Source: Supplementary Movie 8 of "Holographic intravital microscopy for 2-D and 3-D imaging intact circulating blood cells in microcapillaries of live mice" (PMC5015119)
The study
The authors use label-free holographic (quantitative phase) microscopy to image blood cells circulating in mesentery microcapillaries of live, anaesthetised BALB/c mice, in 2-D and 3-D. Signal from tissue that does not move is subtracted, leaving what changes over time.

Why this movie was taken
It belongs to the 3-D part (20-week-old mice; no treatment mentioned). Red blood cells in one microcapillary are shown as a single-panel time-lapse rendering of 3-D refractive index, reconstructed from holograms at 10 illumination angles (10 ms per scan cycle). There is no dye: red is a rendering colour for refractive index, which in red cells reflects haemoglobin; no colour scale is given. The viewing angle may change; an axis marker is at lower left. Shapes can be stretched along the optical axis. Field 30.6 × 32.9 µm; scale bar 5 µm. No clock is printed, and playback speed is not stated.

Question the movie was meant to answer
What 3-D shapes do individual red blood cells have as they travel through a microcapillary in a live animal?

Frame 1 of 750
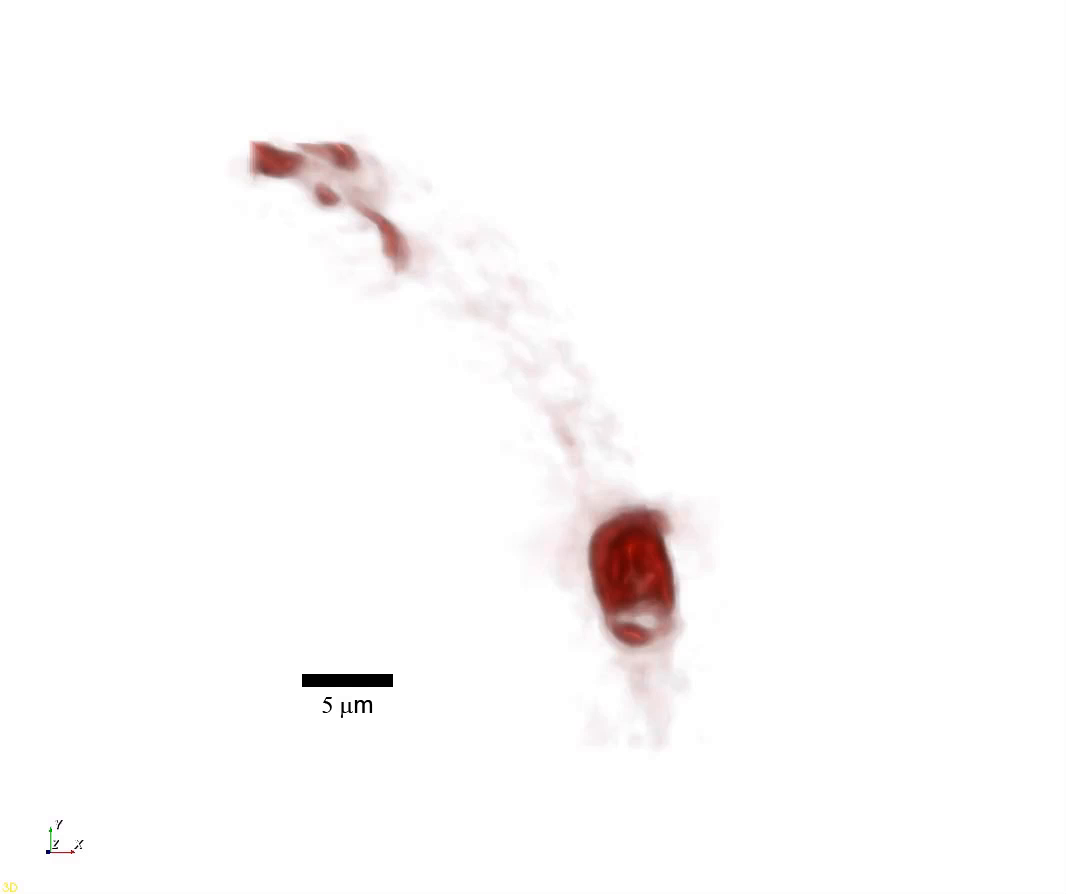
Red blood cells are travelling in near single file through a mesenteric capillary about as narrow as they are. A mouse red cell is a flexible biconcave disc, typically 6–7 µm across, with no nucleus and a haemoglobin-rich interior. Its spectrin-supported membrane bends and shears easily but resists stretching, and its surplus surface area lets it fold or elongate without swelling. In narrow capillaries, plasma drag and wall confinement are known to mould such cells into bullets, parachutes or slippers, which keeps resistance low and the gas-exchange surface close to the endothelium. The movie asks which of these shapes occur in vivo; contrast comes from haemoglobin's refractive index, while the stationary wall has been subtracted, though perhaps not perfectly.

Here one cell fills much of the lower limb of the curved vessel. It is about 7–8 µm along the vessel and 4.5–5 µm across, so it is elongated rather than a resting disc. A pale pocket behind a thin rim at its lower end may be a membrane concavity, possibly a parachute's hollow rear, but one frame cannot give flow direction. Fragmentary signal at the upper end may include parts of cells cut off at the edge of the volume, but the curved strip along the inner wall could equally be signal left by the wall itself. Between them lies a cell-poor, probably plasma-filled stretch of nearly 20 µm, its course marked by only faint residual signal.

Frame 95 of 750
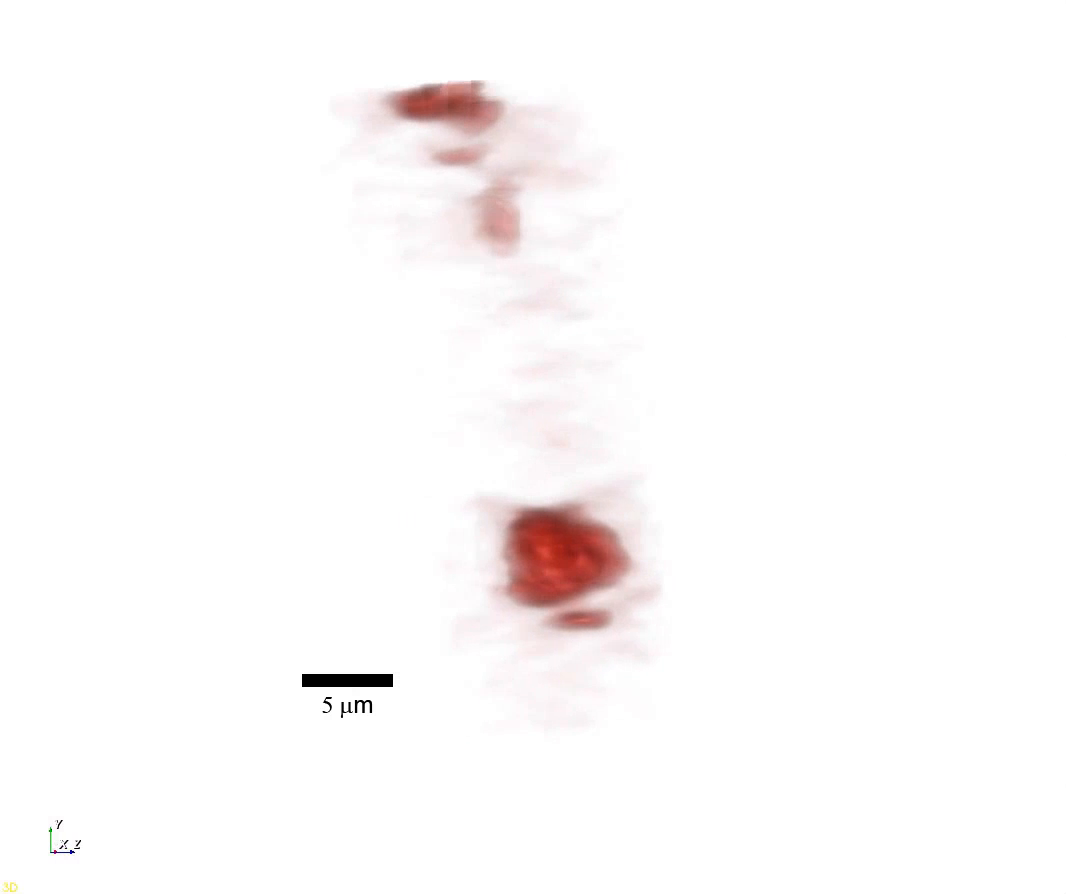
The red cells do not visibly advance or deform over this interval: the same moment of flow is being turned about the vertical axis, so the apparent shape changes are different faces of one cell. The cell proves asymmetric. Face-on it is a narrow capsule, but from the side it is a blunt wedge about 7 µm deep and 5.5 µm long, with a thin strip of haemoglobin signal beneath it. Some of that depth is probably optical-axis stretch. Seen from behind, the pale pocket becomes a notch between two limbs, which strengthens the reading of a real infolding at the lower end. An uneven rim around it would fit a skewed parachute or slipper, shapes known to form when a cell rides off the vessel's centreline, though flow direction is still unknown.

The capillary's bend nearly vanishes side-on, so the vessel curves mostly within one plane, as expected in the thin mesenteric sheet. The fragments at the far end still do not resolve into whole cells.

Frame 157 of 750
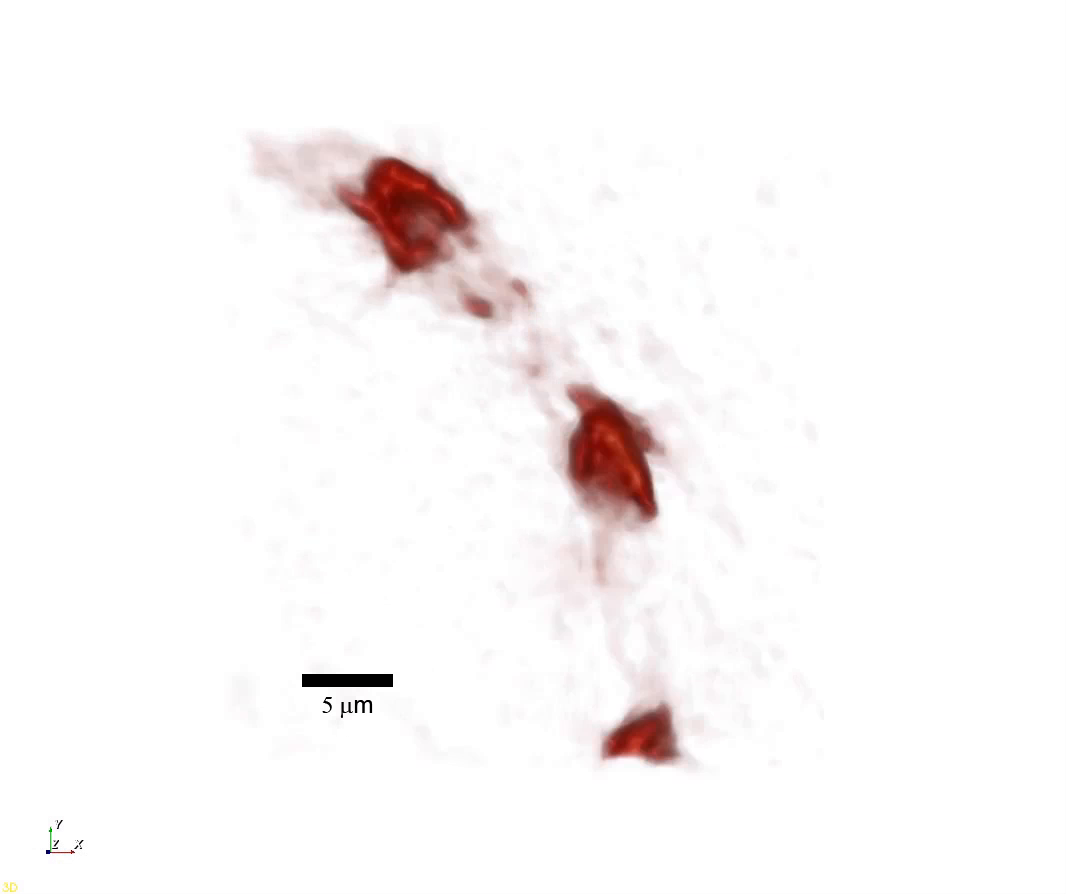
The red cells are now flowing toward the vessel's upper end, so the pocket noted earlier lies at the rear. Once the view is face-on again, the same cell can be followed volume by volume up the vessel. At 10 ms per volume it runs at about 300–430 µm/s through the bend, then at only 110–130 µm/s beyond it. A second cell follows about 18 µm behind and dips from about 300 to 200 µm/s at the moment the first one slows, so part of that slowing may be shared by the whole column. A third cell is just entering.

In the leading cell the hollow opens from a slit behind a thin rim into a broad rear cup, fitting a parachute. This shape is known to arise when the faster central flow pushes the cell's middle ahead while wall drag holds back its rim. The follower is more lopsided: its notched rear gives way to one long trailing limb, closer to a slipper. Neighbouring cells in one vessel thus differ in shape, probably through off-centre position and the bend, though an uneven reconstruction could exaggerate this.

The curved sliver on the inner wall near the exit stays put as cells approach, so it is probably wall-associated residual signal, not a red cell.

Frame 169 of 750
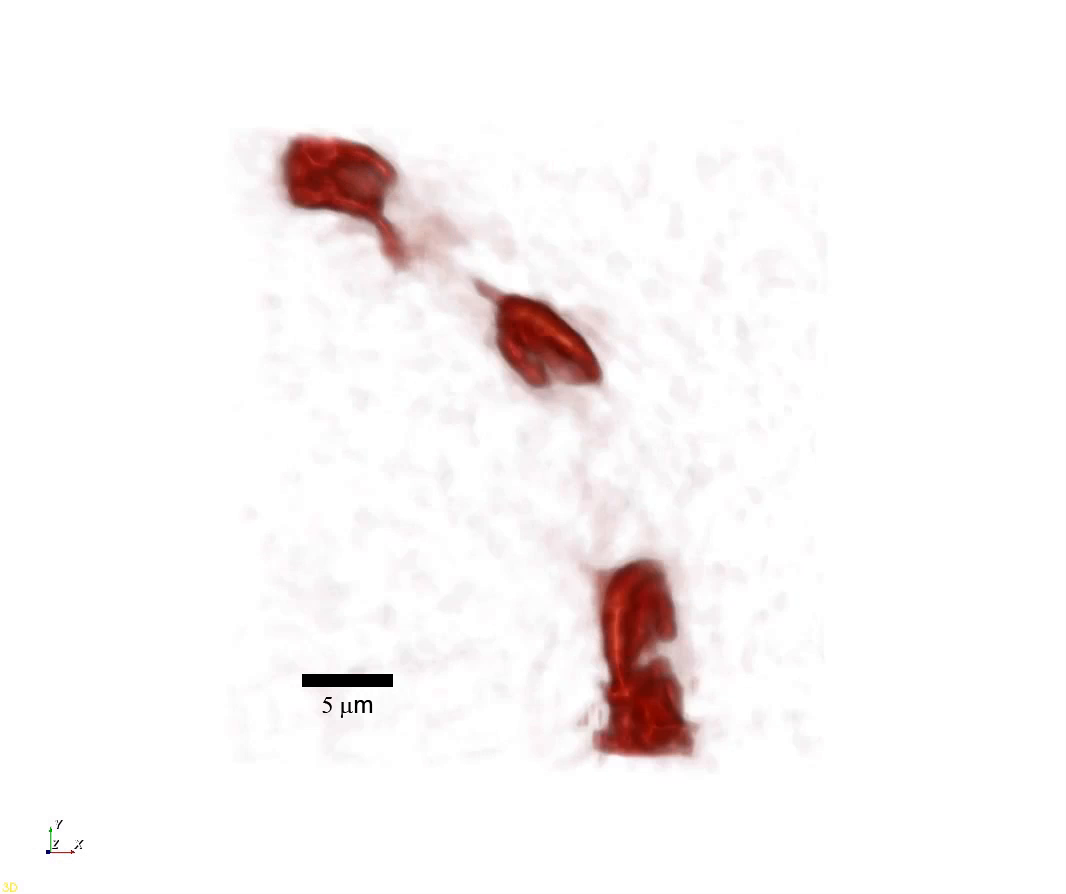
The red cells keep flowing in file, and each carries its own shape round the bend. The second cell advances about 7 µm in 30 ms, and its rear notch opens until its two limbs are nearly equal. It now looks more like a parachute than the slipper suggested earlier, perhaps because it has turned or become better centred. A thin spike at its front appears in successive volumes, but the cell moves 2–2.5 µm during each 10-ms scan, so a motion artefact remains possible.

The third cell enters hook-shaped, with a long limb on the inner side of the bend and a short one on the outer side, which fits a slipper. A fourth, probably separate, cell follows almost touching it, so red-cell delivery is uneven: wide plasma gaps, then a close pair.

The leading cell moves only about 4 µm, with its front perhaps cut off at the volume's edge. The thin tail behind it lies just where the inner-wall strip lay before the cell arrived, and it does not advance with the cell. It is therefore probably wall-associated signal being uncovered, not a limb dragged along the wall.

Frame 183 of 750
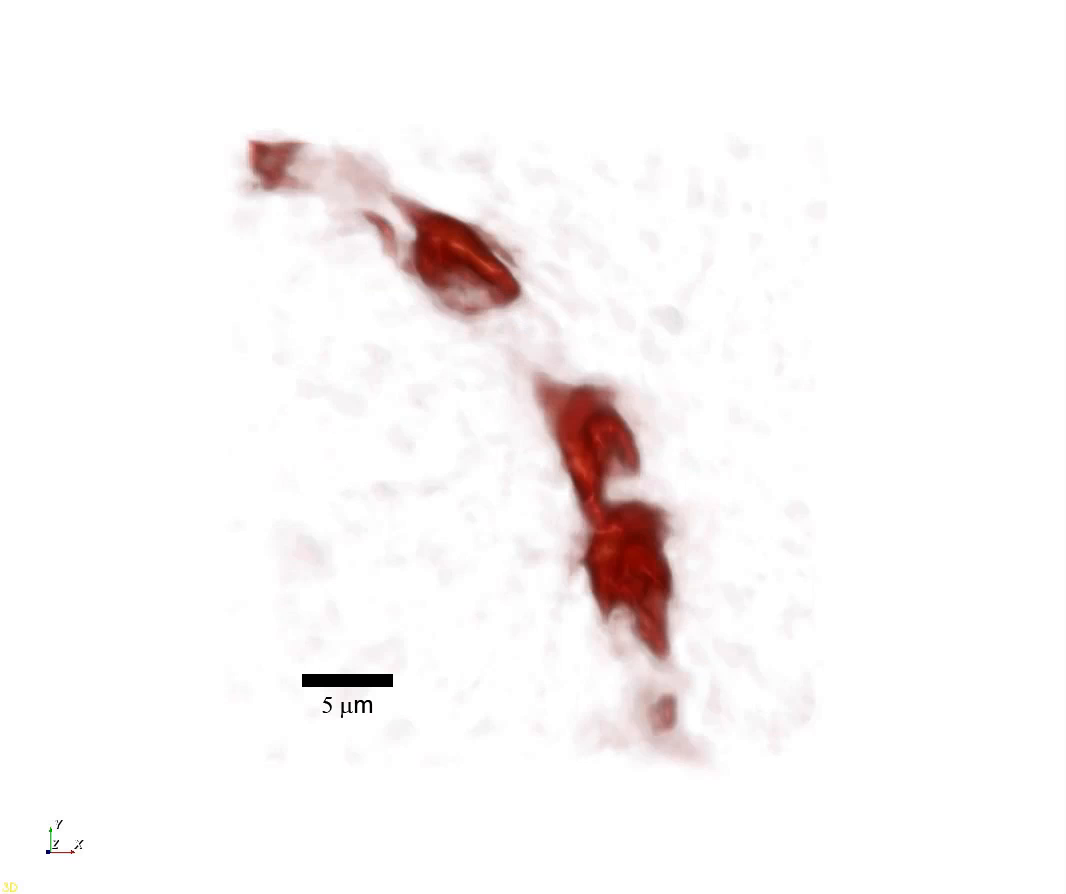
The red cells are bunching as they round the bend: the third and fourth move up by about 9–10 µm as a pair in 30 ms, the third speeding up from about 260 to 400 µm/s. The second advances only 6–7 µm, cutting the plasma gap ahead of the pair from about 10 to 5–6 µm. Speed probably varies with local vessel width and each cell's fit, although travel in depth would also look slower.

The third cell keeps its hooked slipper form, its long inner limb reaching the fourth cell. The fourth, now fully inside and clearly a separate body, trails its longer limb on the outer side, so the bend alone does not decide which side lags. The second cell's rear is becoming a pale, thin-rimmed cup beside a dense outer ridge, consistent with a parachute tilting or turning.

The leading cell is leaving, and the strip behind it stays in place on the inner wall, supporting the wall-signal reading. The second cell's front spike nearly vanishes and returns, which a scan artefact could do more readily than a lasting membrane fold.

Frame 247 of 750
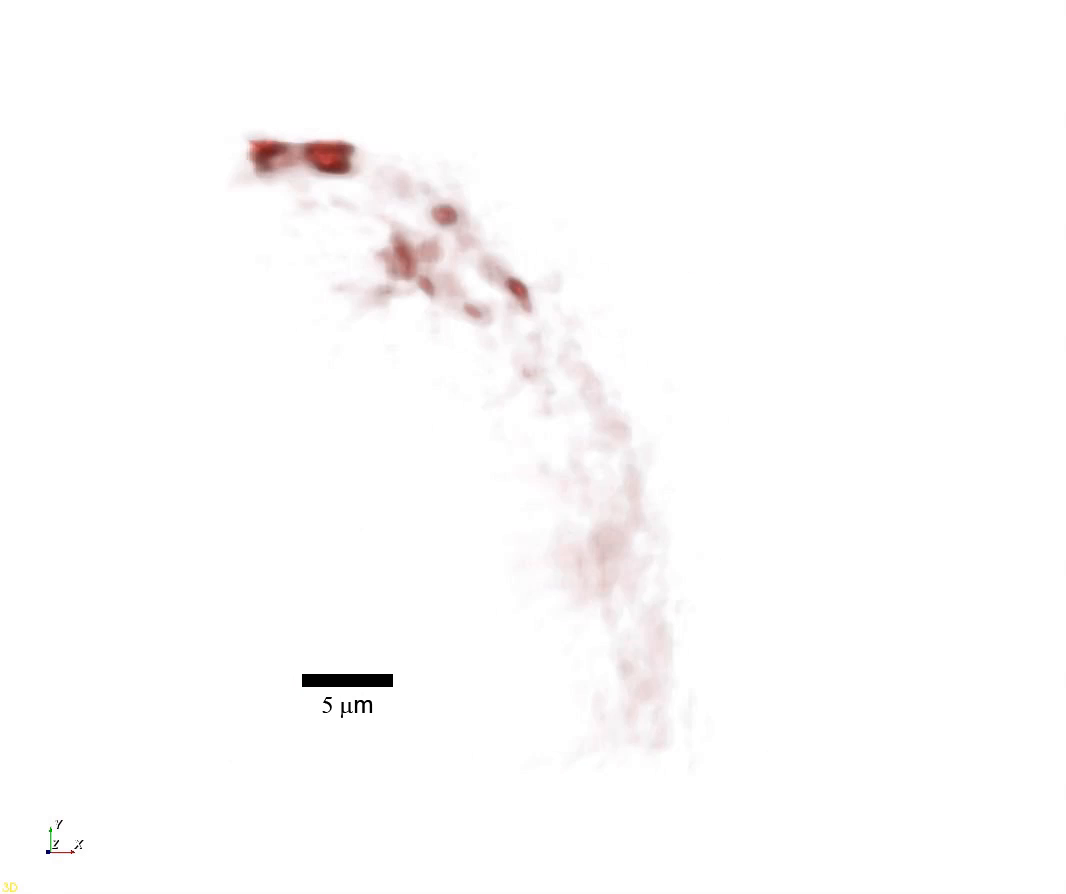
The red cells have closed into a short train and are leaving, so the capillary now carries mostly plasma. The third and fourth cells went from touching to overlapping, then ran up behind the second as it slowed near the exit. Besides that local slowing, the column shares a brief check: around frame 199 the second, third and fourth cells all drop within about 10 ms, from about 120, 270 and 350 µm/s to 70, 130 and 140, then speed up again. A common driving pressure must have dipped. The heartbeat is one candidate, since pulsatile flow reaches mouse capillaries (PMC6516827), but cells plugging nearby branches could also do it. The fourth cell's rear opened into two limbs, more parachute-like than before, while contact blurred the other outlines.

Several bodies about 1–2 µm across travelled downstream behind the train. One, followed for about 100 ms, averaged near 200 µm/s and slowed with the cells. Their refractive index peaks near 1.36–1.37, below the red cells' 1.39–1.42, and with their size and motion this suggests platelets, though nothing marks them. Some of the last fragments appear while background speckle is high and may be noise. The irregular cluster on the inner bend overlaps the earlier strip, so it may be partly wall signal.

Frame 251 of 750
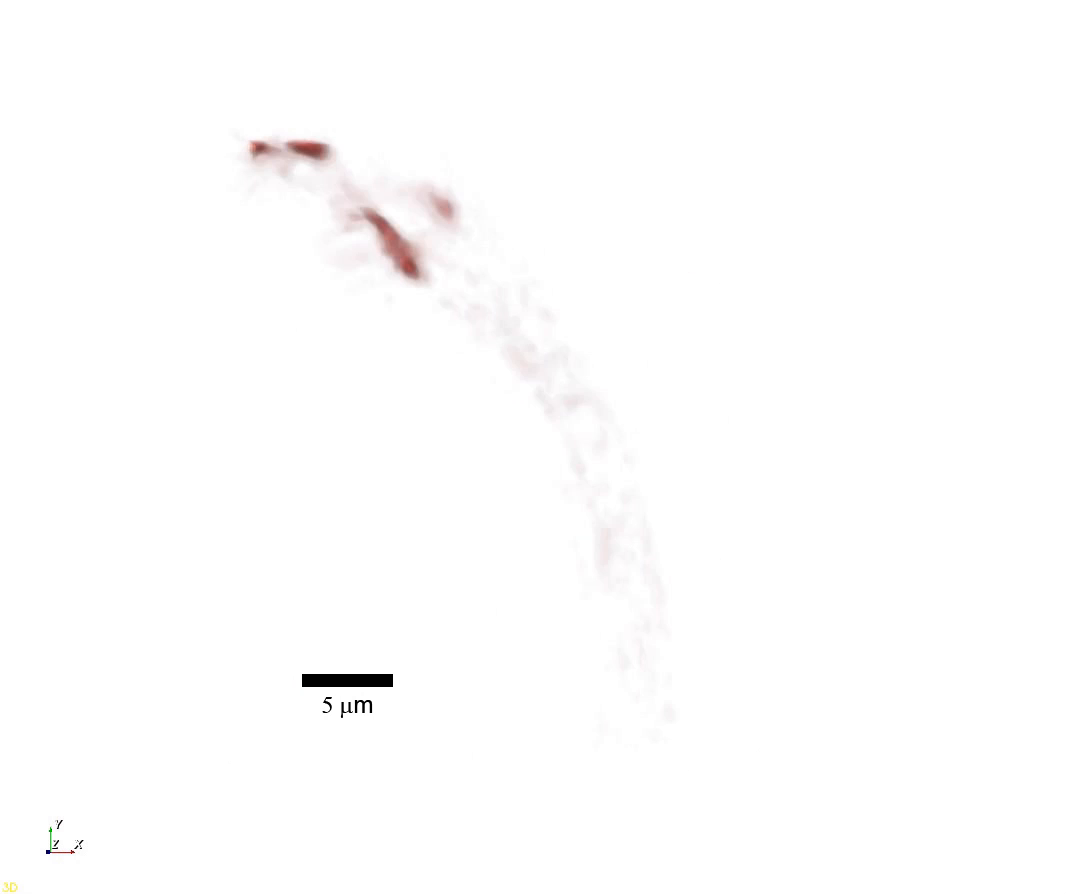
The capillary is still between red cells, carrying mostly plasma. The last red-cell pieces at the exit have thinned to slivers, consistent with trailing edges leaving the volume, and no new cell has entered upstream. Such gaps are normal in capillaries, where red cells arrive unevenly, and they probably interrupt local oxygen delivery briefly.

Most of the small bodies are gone, but only about 10 ms has passed and they had been moving roughly 1–3 µm per scan, so plasma could not have carried them all out. Background speckle falls at the same step, so many of the last fragments were probably noise. One faint body remains near the outer wall, about 1.2 µm downstream of where the leading one was, so it is probably that same body; its identity as a platelet remains a guess.

On the inner bend, the irregular cluster has given way to one slender strip, about 4–5 µm long and 1 µm wide, lying along the wall where the earlier sliver was. This strengthens the wall-signal reading: the cluster was probably this strip with passing bodies overlapping it. A flattened cell held at the wall remains possible.

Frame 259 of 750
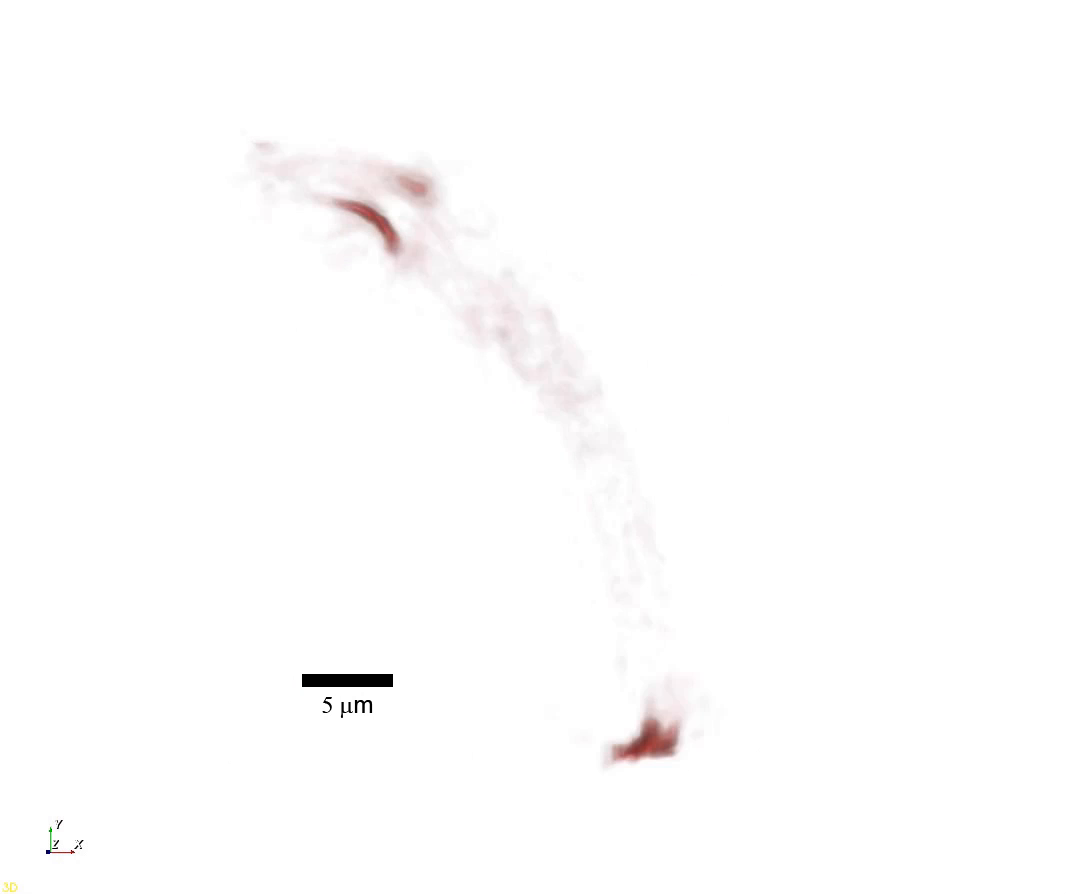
The plasma gap is ending: the front of a new red cell enters at the upstream end as nearly all the last haemoglobin signal leaves at the exit. Only about 3 µm of the newcomer's length is inside the volume, across roughly 4 µm of the vessel. Its uneven front, further ahead on the outer side, could mean an off-centre cell, but clipping at the edge prevents calling it a slipper or parachute. More than 30 µm of vessel ahead of it holds no whole red cell, so local oxygen delivery was probably uneven.

The small body by the outer wall has moved about 2 µm in 20 ms, roughly 100 µm/s. That is only a little slower than the last red cells through this stretch, so it is carried along in slower plasma near the wall rather than held there.

The inner-bend strip has become a thin crescent, but it still lies on the same stretch of wall. Only its downstream end has lengthened, perhaps because another small body is passing over it. A strip that keeps its place fits wall-associated signal better than a sliding cell.

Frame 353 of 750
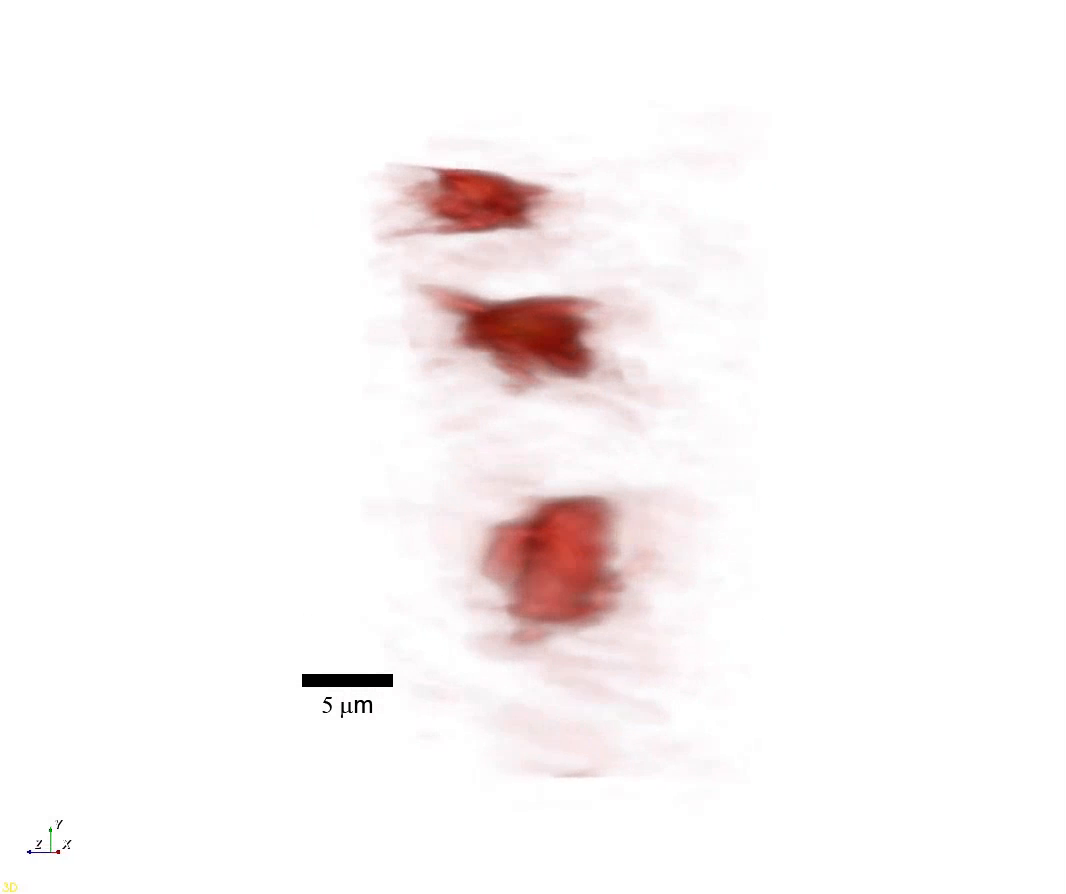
The plasma gap has ended and red cells again travel in file. The newcomer enters whole, about 7–8 µm long and 4 µm across, with a small rear pocket that opens into a notch. It advances at about 300 µm/s, then slows to about 120 µm/s near the exit, where it may also be clipped, while two more follow. The follower closes from about 24 to 13–14 µm behind it, another hint that trains gather here. All three also slow at once near frame 325 and then recover, so the drive varies as well as the position.

Shapes again differ. The middle cell's rear splits into unequal limbs, the outer one thick, as in a skewed parachute or slipper; the third is an arch around a rear hollow, closer to a parachute. Both leading cells gain a front spike near the bend. It may reflect local squeezing, but each cell moves up to 3–4 µm during a scan, so a motion artefact is possible. The view then turns, with flow held. Side-on, all three are about 7 µm deep, so they look flattened rather than round in section, though optical-axis stretch exaggerates this.

Before the new cell arrived, two small bodies left at the exit and the inner-bend strip faded without moving. Fading in place fits wall signal that is subtracted better at some moments than others.

